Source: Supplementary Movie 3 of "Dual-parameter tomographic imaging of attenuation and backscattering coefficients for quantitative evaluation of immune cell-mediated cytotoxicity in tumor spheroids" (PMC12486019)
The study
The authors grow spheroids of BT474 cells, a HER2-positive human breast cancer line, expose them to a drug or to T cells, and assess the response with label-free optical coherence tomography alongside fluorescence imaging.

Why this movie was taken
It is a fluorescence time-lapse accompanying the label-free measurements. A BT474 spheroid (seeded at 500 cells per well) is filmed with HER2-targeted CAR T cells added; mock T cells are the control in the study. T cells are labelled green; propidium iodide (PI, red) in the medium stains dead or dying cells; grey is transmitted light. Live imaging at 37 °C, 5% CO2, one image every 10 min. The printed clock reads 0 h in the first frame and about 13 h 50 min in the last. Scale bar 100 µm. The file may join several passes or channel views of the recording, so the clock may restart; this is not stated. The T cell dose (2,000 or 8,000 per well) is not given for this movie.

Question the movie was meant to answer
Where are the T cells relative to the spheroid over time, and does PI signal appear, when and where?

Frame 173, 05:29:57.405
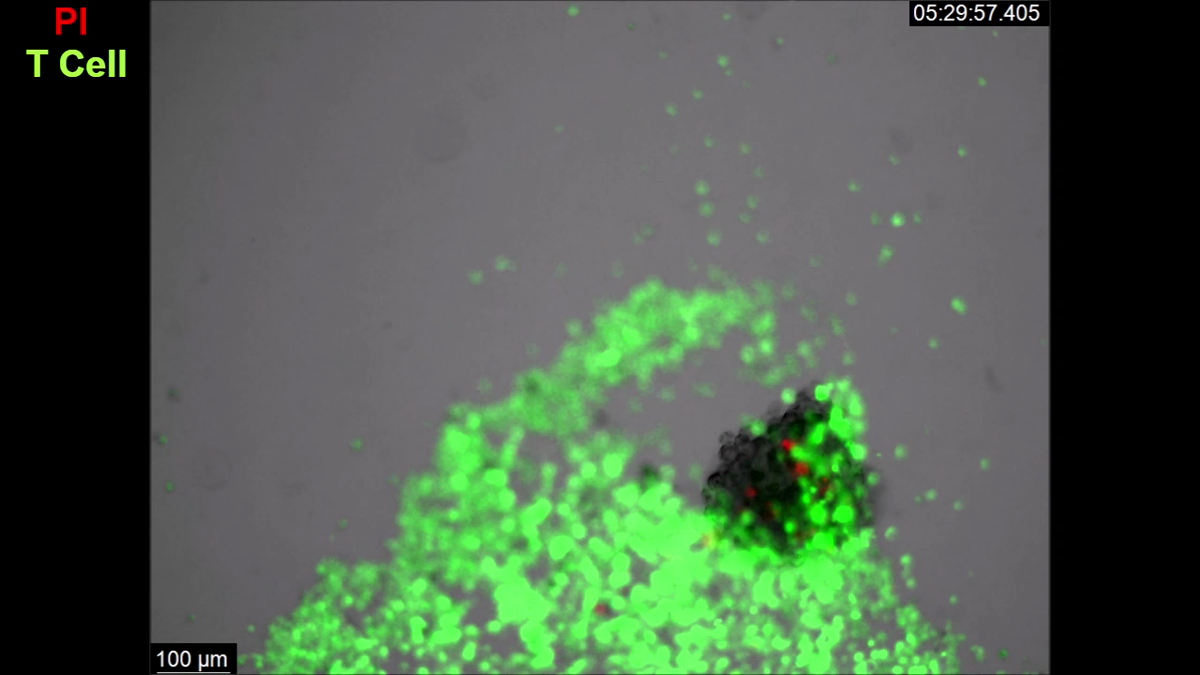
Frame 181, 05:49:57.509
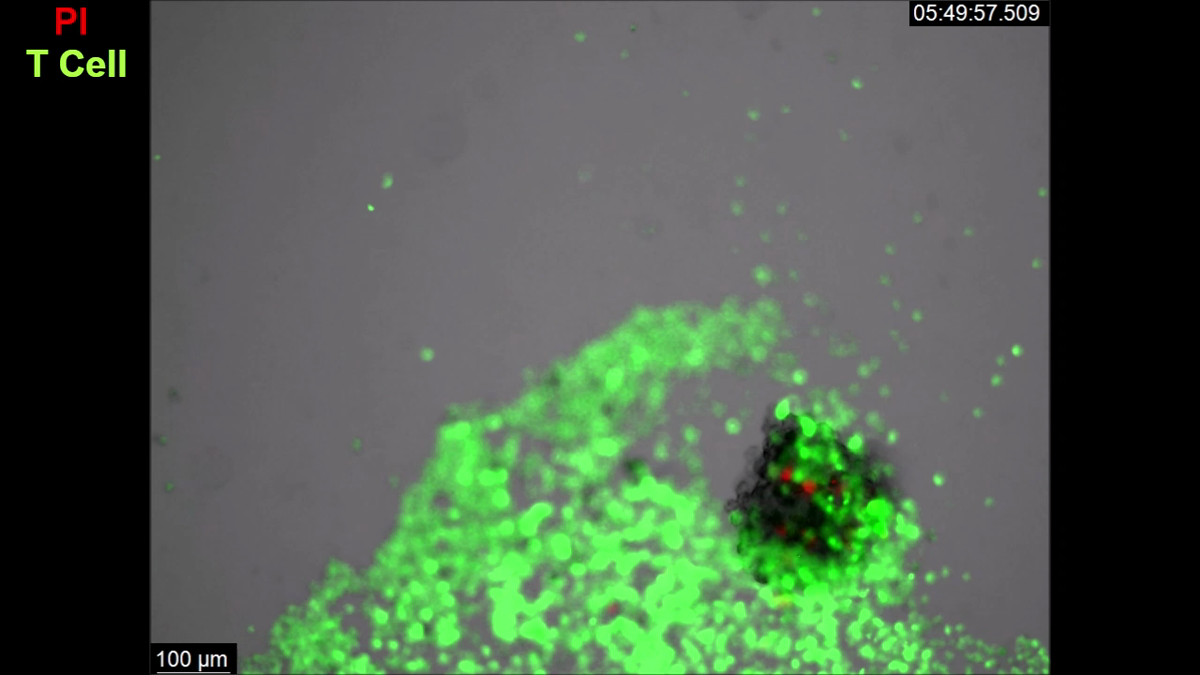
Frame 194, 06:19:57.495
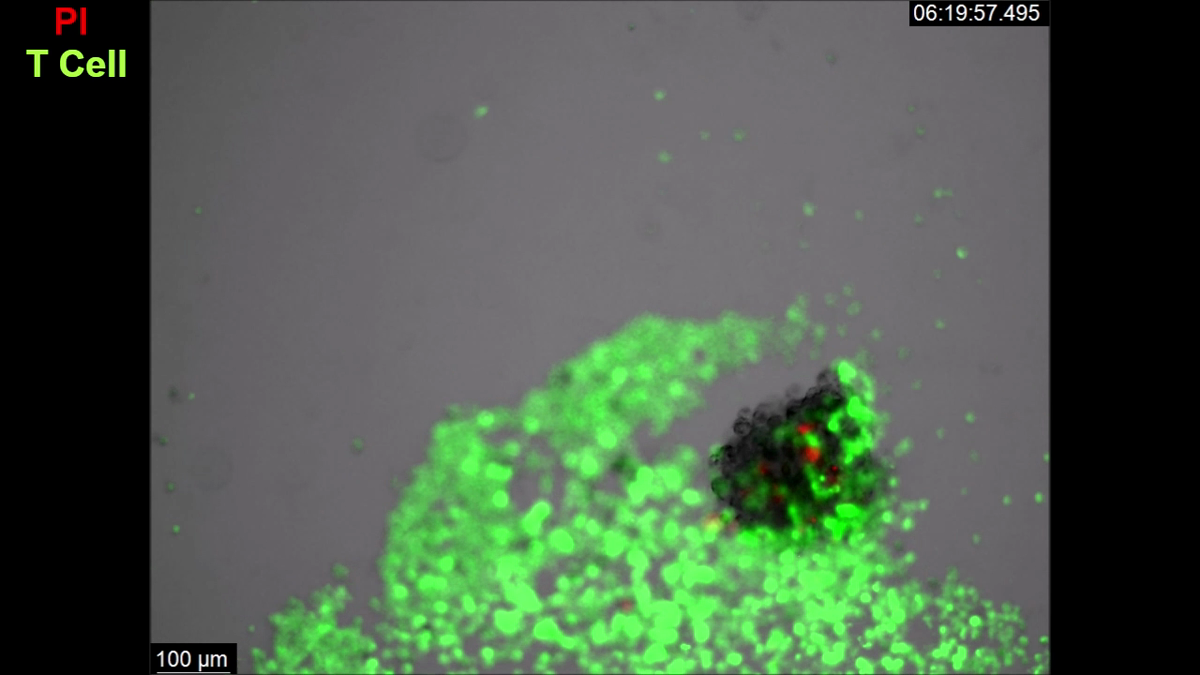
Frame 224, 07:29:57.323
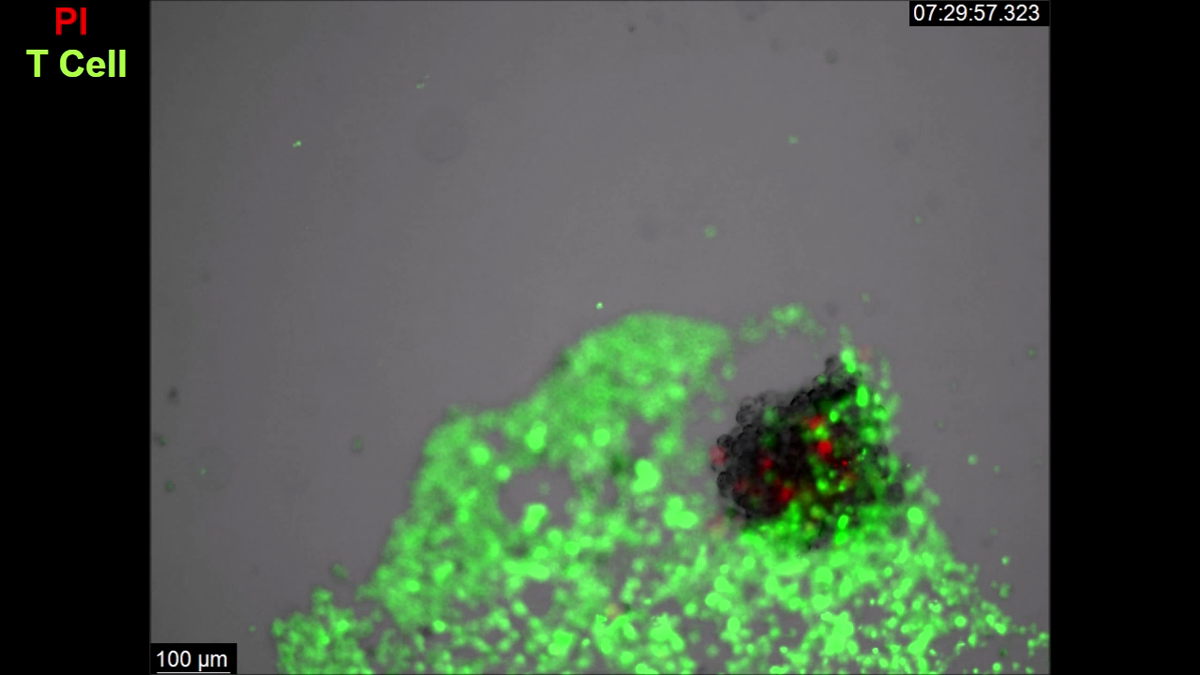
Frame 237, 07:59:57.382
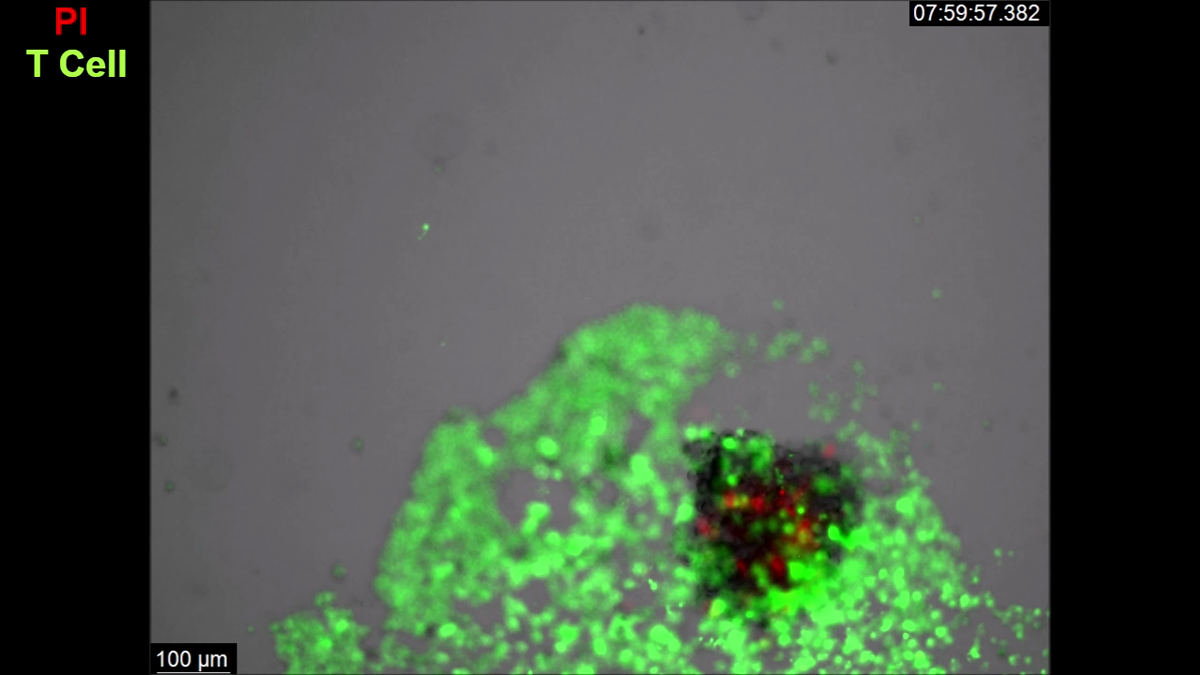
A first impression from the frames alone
The tumour expands before most of it takes up PI. From 6:20 to 7:30 the spheroid widens from about 240 to 260 µm. Internal features separate by a similar 8-9% with little turning, while most of the tumour is still PI-poor. Structural loosening therefore precedes widespread membrane failure. Sublethal perforin hits, caspase cleavage of junction proteins, or cytokine-driven loss of adhesion could all do this, and so could flattening onto the well floor. If real, it is an early transmitted-light sign of attack that PI misses, relevant to a study of label-free readouts.

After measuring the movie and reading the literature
Tumour ball widens before most cells die
In the one filmed tumour ball under attack by engineered T cells, the ball widened by about 8% in just over an hour, inside as well as at its edge, before the main rise of a dead-cell dye; a flat image cannot tell swelling or loosening from sagging onto the dish, and such widening has been described before.

What cannot be tested comes first: this is one CAR T spheroid, seen in projection, with no height, volume or adhesion marker. The cause is therefore open.

The widening is real. Between 6:20 and 7:30 the equivalent diameter rises from 233 to 251 µm, by 7.7-9% at three thresholds; image-to-image noise is 0.8 µm. The longest chord grows only 4%. A stricter tracking test, with every patch followed forwards and back, gives an interior scale of 1.03 at 7:00 and 1.10 at 7:30, nearly equal on both axes; the core alone gives 1.08. Direct registration gives 1.09 and PI spots 1.10. Red-channel tracking disagrees at 1.01, and a brief rocking at 7:10 blurs the exact size, though the spread had begun before it.

At the same hour 0 of 2 controls widen: untreated and mock interiors both scale by 1.002. Later, 2 of 2 controls do widen, untreated by about 14% and mock by 7%, as their own PI rises. Widening is therefore not peculiar to CAR T attack; its early onset is, with one spheroid per arm.

"Before PI" needs narrowing. Bright PI covers 4% of the tumour at 6:20, 7% at 7:30 and 53% at 10:00. At the lowest threshold, dim red already covers 29% of the central disc at 6:20 and 48% at 7:30. Widening precedes the main PI rise but runs alongside an early one.

T cells stuck to the edge cannot explain a spreading core, and the authors' own T cell signal falls after 6 h (Fig. S10). "Structural loosening" is plausible, since edge cells look rounder, but sagging is as well: the authors' OCT shows CAR T spheroids losing height and volume (Fig. 4). That OCT also cuts against widening, because diameter does not rise at 6-8 h and falls by 12 h, and the Fig. S8 spheroid is no wider than mock. Perforin, caspase and cytokine causes are untested.

Little is new. The source paper states that CAR T spheroids grow in diameter and are "disrupted and loosened", and that optical signals change before PI. PMC8744335 reports the same enlargement of BT474 spheroids by HER2-CAR T cells and suggests swelling. What remains is the onset time and the spread of the interior, in one spheroid. The decisive test is height and area together in the same spheroids, every 10 min from 5 to 9 h, with replicates.

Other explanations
1. T cells piling on the edge (Fig. 4 caption). For: T cells crowd and blur the lower outline. Against: the inner core spreads 1.08; bright-green coverage falls 0.41→0.34; authors' T cell signal in spheroids peaks at 6 h and falls after (Fig. S10, n = 3). Sole cause 5%.
2. Rocking, tilt or focus. For: a transient 8-11° turn at 7:10, when much of the jump occurs, and a roll at 7:40. Against: 1.031 with equal axes at 7:00, before the turn; the turn reverses but the spread stays; controls that move 4-9° in registration stay near 1.00. Material share 15%.
3. True swelling. For: near-isotropic in plane, PI follows. Against: OCT volumes fall. Central light fell 0.089→0.045 of background, which does not suggest thinning, but PI overlay and scattering confound it. 25%.
4. Generic PI-linked or phototoxic loosening. For: both controls widen later with PI; dim red rises during the widening here. Against as sole cause: about 4 h earlier here; at PI fraction about 0.075 this spheroid is up over 12%, untreated about 0%, mock about 4%. Contributor 20-25%.

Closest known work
Nearest: PMC8744335 (opened): BT474 spheroids with HER2-CAR T in agarose-coated wells were significantly larger than untreated or mock, possibly by "swelling of spheroids by the attack of HER2-CAR T cells", citing Szöőr et al. Same cells and effector; differs in being an endpoint outline, not ordered against PI, and it also blames bound cells. PMC12486019 (source, opened): widening plus loosening at 12 h, optical change before PI. Left as new: in one spheroid, onset near 6-7.5 h and spread of the interior. Szöőr et al. not found, so not read. PMC12520373 (passages) and PMC10982377 (passages): no prior expansion in the passages returned. Others: abstracts only.

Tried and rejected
First segmentation failed on the untreated movie (vignetted corner); redone with background fit, whose first main image also failed and was ignored. Mock run in a check did not finish; repeated in a check. Core darkness as a flattening test: confounded, and stopped before the controls. Red and green tracking (1.01 and 1.08) disagree with transmitted light; given less weight because these objects move or brighten, but they count against an exact figure. After about 10:20 the main outline is clipped and merges with T cells. Coarse 30-min registration: 1.00, 1.06, 1.04, then 1.02, 1.00, 1.02. PI order is threshold-dependent.

